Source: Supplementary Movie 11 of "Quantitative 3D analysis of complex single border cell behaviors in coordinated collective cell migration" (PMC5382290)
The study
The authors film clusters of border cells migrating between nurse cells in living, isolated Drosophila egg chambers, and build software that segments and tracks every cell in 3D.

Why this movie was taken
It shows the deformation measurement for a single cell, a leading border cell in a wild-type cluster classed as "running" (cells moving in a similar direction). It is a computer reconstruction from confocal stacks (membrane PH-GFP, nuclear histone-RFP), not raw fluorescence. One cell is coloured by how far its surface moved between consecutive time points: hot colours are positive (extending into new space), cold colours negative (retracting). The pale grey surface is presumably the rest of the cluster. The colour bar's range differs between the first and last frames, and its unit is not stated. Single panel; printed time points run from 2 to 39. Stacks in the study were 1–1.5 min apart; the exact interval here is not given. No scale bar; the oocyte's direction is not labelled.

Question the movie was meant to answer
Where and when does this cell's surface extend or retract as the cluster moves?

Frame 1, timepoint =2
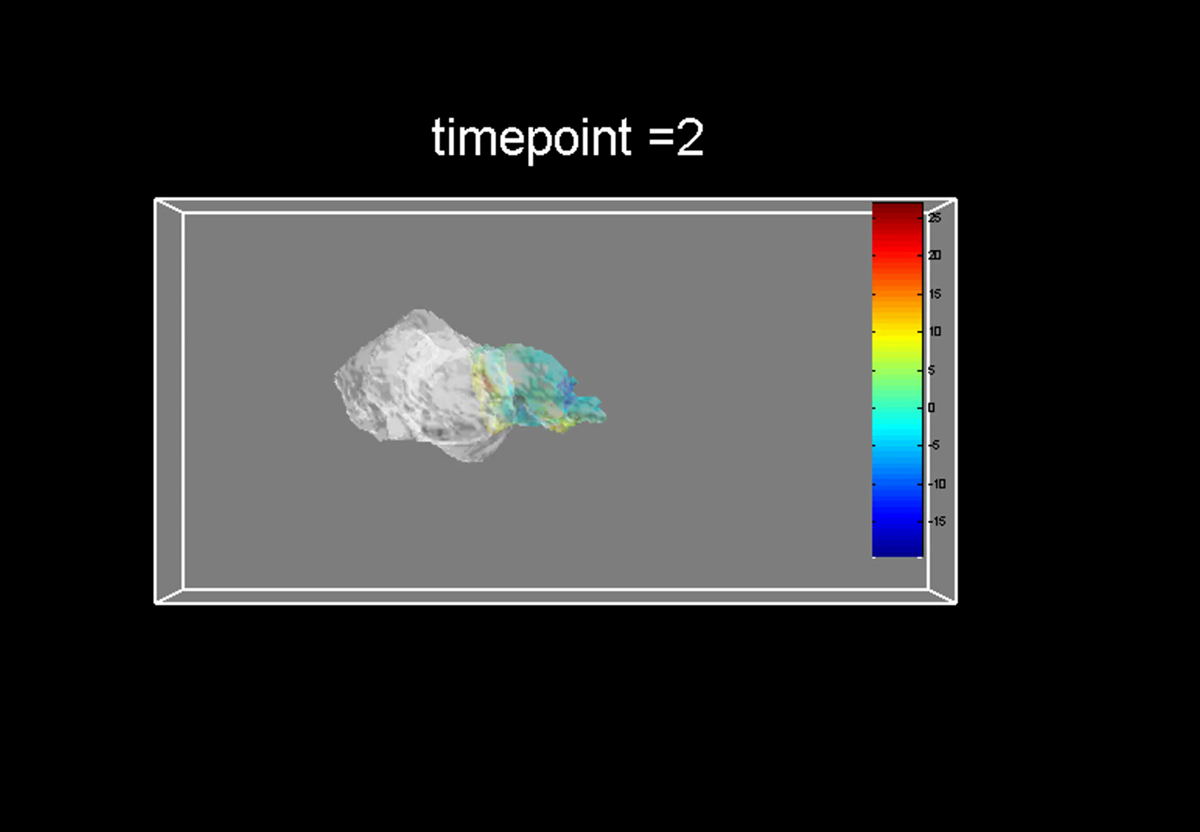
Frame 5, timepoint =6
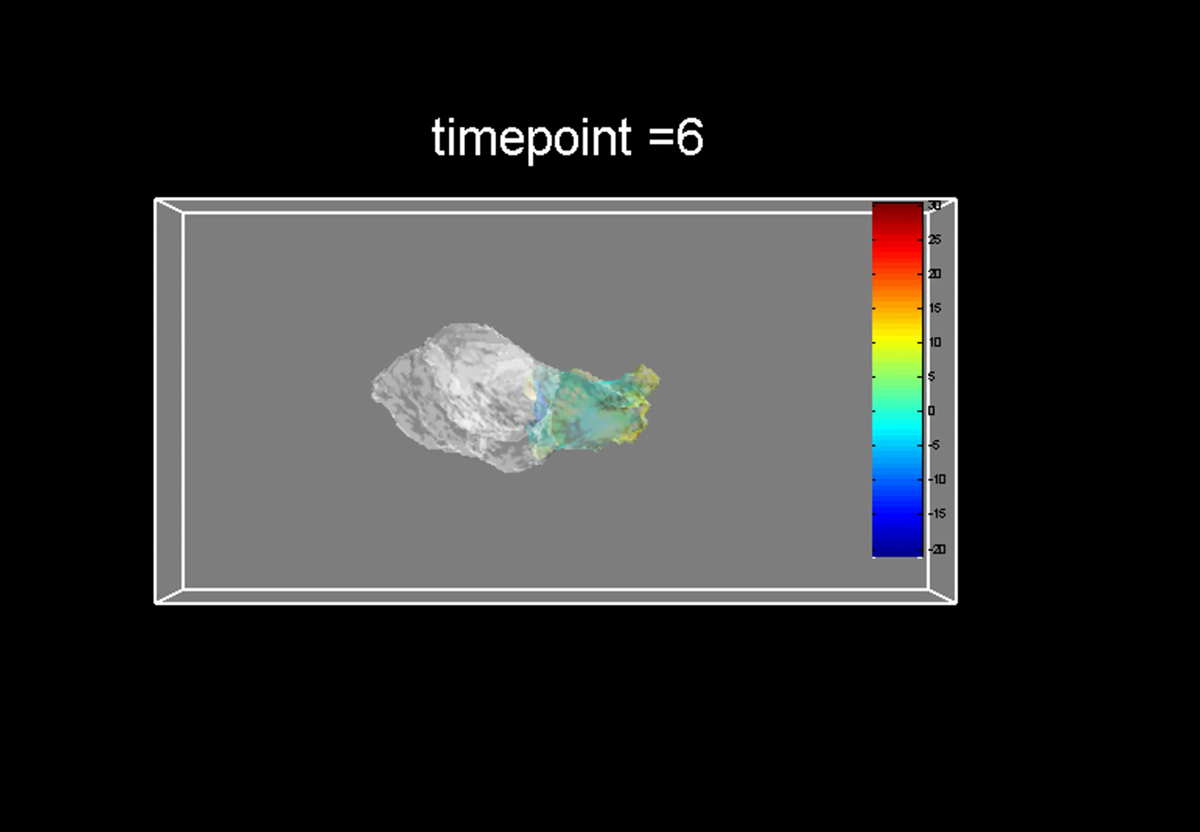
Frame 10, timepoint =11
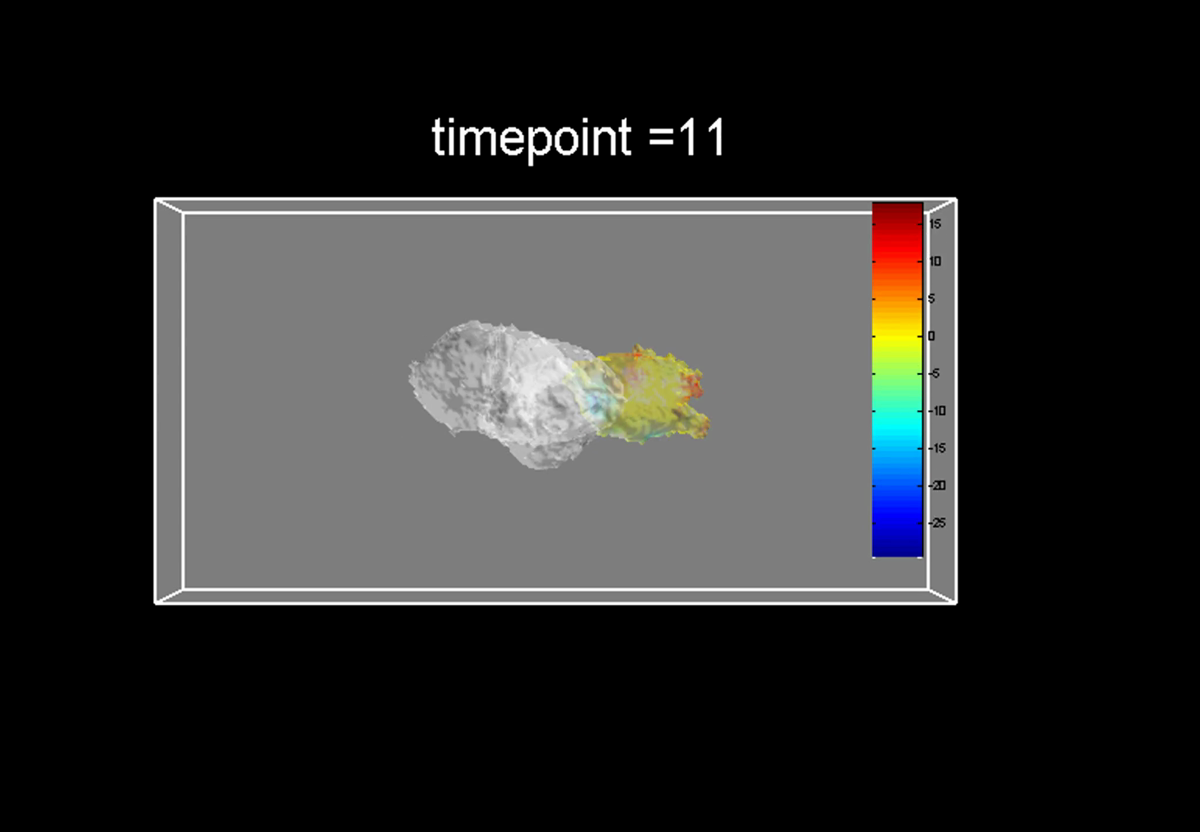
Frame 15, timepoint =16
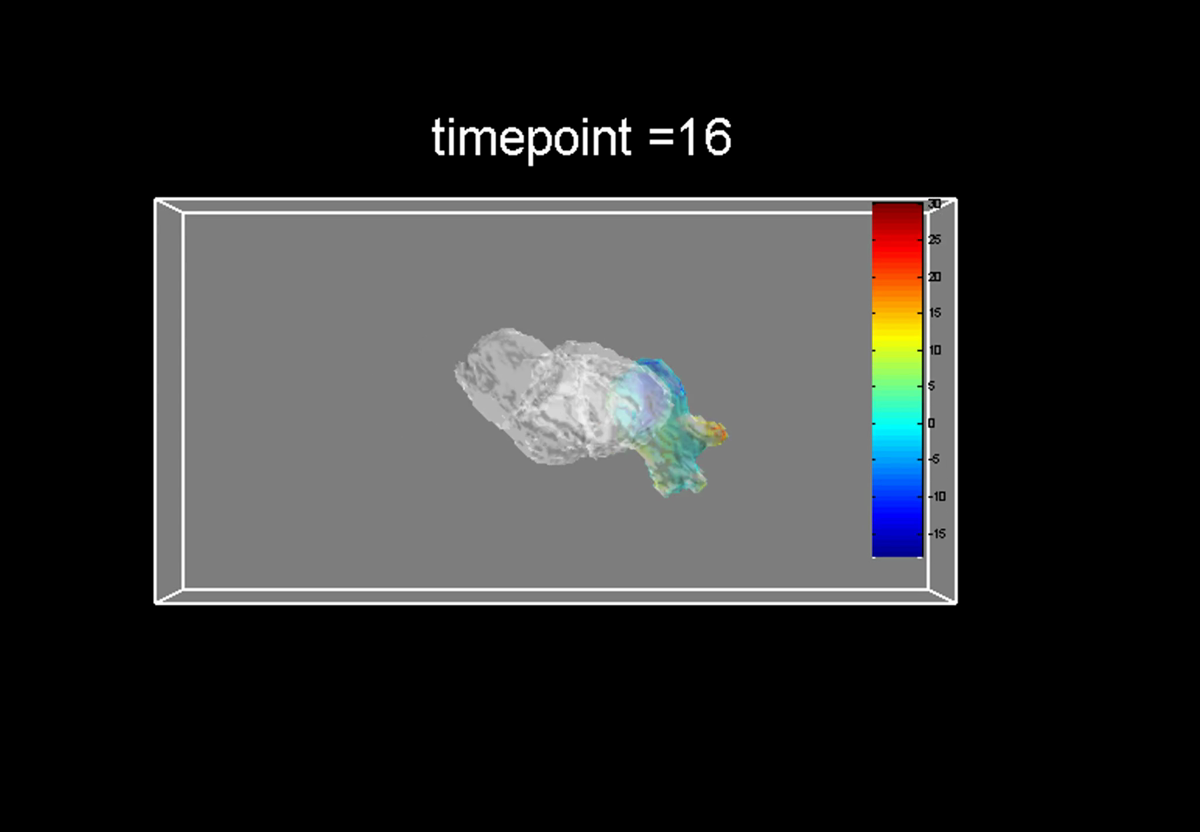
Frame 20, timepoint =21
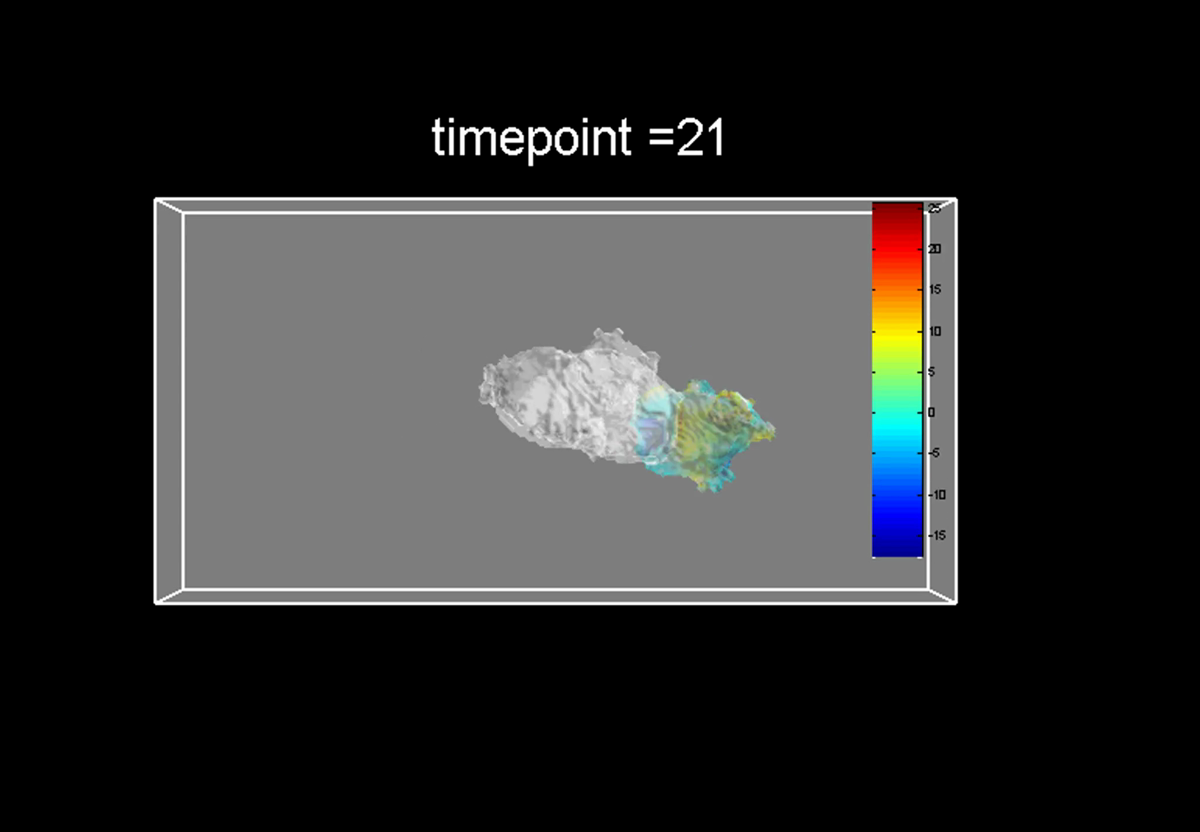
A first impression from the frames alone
The gap between two prongs repeatedly becomes the new front, rather than one prong winning. Seen: after the leader forks at time point 3, the space between the prongs and the underside extend and fill by 5-6. At 16-19, after the upper and lower prongs have taken turns, a slim protrusion arises between the failing shoulder and the lower prong and becomes the main front, while both older fronts are absorbed. Established: in other work, Rac-driven actin builds border cell protrusions, and nurse-cell junctions can offer paths. Inference: if a notch simply marked a rigid nurse-cell obstacle, the cell should not advance through it so soon. The prongs may instead straddle a yielding nurse-cell edge or open space for a central protrusion, or local inhibition around two competing Rac peaks may release the region between them. This challenges the simple reading that the leader tests two paths and picks one.

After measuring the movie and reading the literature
One lasting new front between prongs, no rule
In one filmed border cell, the front-most point moved to the dent between two prongs after 4 of 15 notched time points and lasted only once, while an existing prong stayed or took the lead after 10 of 15, so dents are not favoured starting sites.

The tests this claim needs most, many forked single leaders and nurse-cell or Rac imaging, could not be run. The test that could be run, whether new growth favours notches, came out against it.

The claim is that a forked border cell leader repeatedly advances through the gap between its prongs. In this one cell, 15 time points show a front notch. An existing prong was front-most next in 10, the notch region in 4, with one tie (hand count from checks, no chance level computed). Only one of the four lasted.

First cited episode, time points 4 to 6. The fork is real, with a notch about 2 um deep. Hot colour then covers the old gap and the underside. But the leader's outline moves 14 px sideways, against 5 px for the rest of the cluster, the upper edge withdrawing as the lower extends. The tips and notch move together and the notch becomes shallower. Since the colour is a nearest-surface distance between stacks, it marks the upper prong swinging over the gap as extension. The upper prong then leads. In the fixed frame this would look like a takeover; in the cell's own frame it does not.

Second episode, time points 15 to 19. Between a withdrawing upper shoulder and a stalled lower lobe, a narrow protrusion appears, about 3 um in one interval, and keeps the lead. Movie 3, the same cell in plain colour, shows it. Its base spans the concavity and the lower lobe's flank. This is confirmed in projection.

Three other notch takeovers, at time points 10, 21 and 26, are brief, follow shallow notches of 6 to 8 px, about two voxels, and may be contour noise; the first looks like a hook from the lower prong.

Across the movie, growth sites in the cell's frame lie at the 50th to 55th percentile of concavity, the same backwards (48th and 55th); in the fixed frame they are below half, and lower than in reverse. Notches are not favoured here.

By eye, neither independent movie with a leader shows the pattern, but Movie 9's fork is between two cells.

Cause is untested: no nurse-cell, actin or Rac signal is drawn, and the authors warn of segmentation errors where membranes of one cell lie close. The paper shows the fork in Fig. 5b without discussing the gap. Splitting and de novo pseudopodia are known in Dictyostelium. The most likely reading is ordinary protrusion turnover on a swinging front, with one lasting instance beside a notch.

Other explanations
1. Segmentation or small-contour noise as the main source of notches (about 10%; it may well produce the 6-9 px ones, roughly 2 voxels, including those before tp10, tp21 and tp26). For: cell radius 17-20 voxels, and the authors say errors may arise where two membranes of the same cell are close. Against: tp10-15 notches of 14-26 px recur over six time points and the tp16 protrusion lasts. Untested: no raw fluorescence of this cell.
2. The prongs straddle a nurse-cell edge and the cell then enters a junction between them (about 10% for tp16). For: the paper says external protrusions squeeze between nurse cells. Untested: no nurse-cell surface is drawn here.
3. Local inhibition around two Rac peaks releases the region between them (about 3%). For: local negative feedback on Rac in neutrophil-like cells. Against: that paper has turning toward lateral edges and no inhibition at a distance. Untested here: no Rac signal.
4. Projection: a protrusion at another depth crosses the notch (about 15%, may overlap with the best explanation). The Movie 3 inset is too small to decide.

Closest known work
Nearest opened: PMC2920832 (in part). Dictyostelium pseudopodia arise by splitting near the current tip, alternating right and left, or de novo in regions without recent activity. Same: alternating prongs and an occasional separate protrusion. Differs: free amoeba, about 6000 pseudopodia. Left as new: only that one border cell leader in vivo once made a lasting front in or beside a concavity.
PMC10553818 (opened in part): local negative feedback on Rac prevents front-locking in neutrophil-like cells. Differs: measured signalling, other cell type, turning toward lateral edges.
PMC10150694 (search listing only): HL-60 cells whose front is split by a bifurcating channel commit late to one front.
PMC9556596 (search listing only): Rac1 pools in border cell protrusions and cables.
PMC5382290: the source, opened. A search for the border cell tissue topography paper did not return it, so it was not compared.

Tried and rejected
First concavity test missed most events because thin rims of the cluster mask were treated as neighbouring cells; rebuilt in a check. Rest-of-cluster shifts in a check (dx = 0) are wrong for the same reason. A check returned nothing. A check's registration has a +1 px offset in each axis by self-test. Reading colour directly as extension was rejected: the bar is rescaled each frame, with zero in yellow at tp11 and green-yellow at tp15 and tp18. Silhouettes sit at x833 repeatedly from tp35, probably a volume edge, so late events are not used. My first report named only tp16 and tp10 as notch takeovers; recounting the tip lists added tp21 and tp26 as short ones.

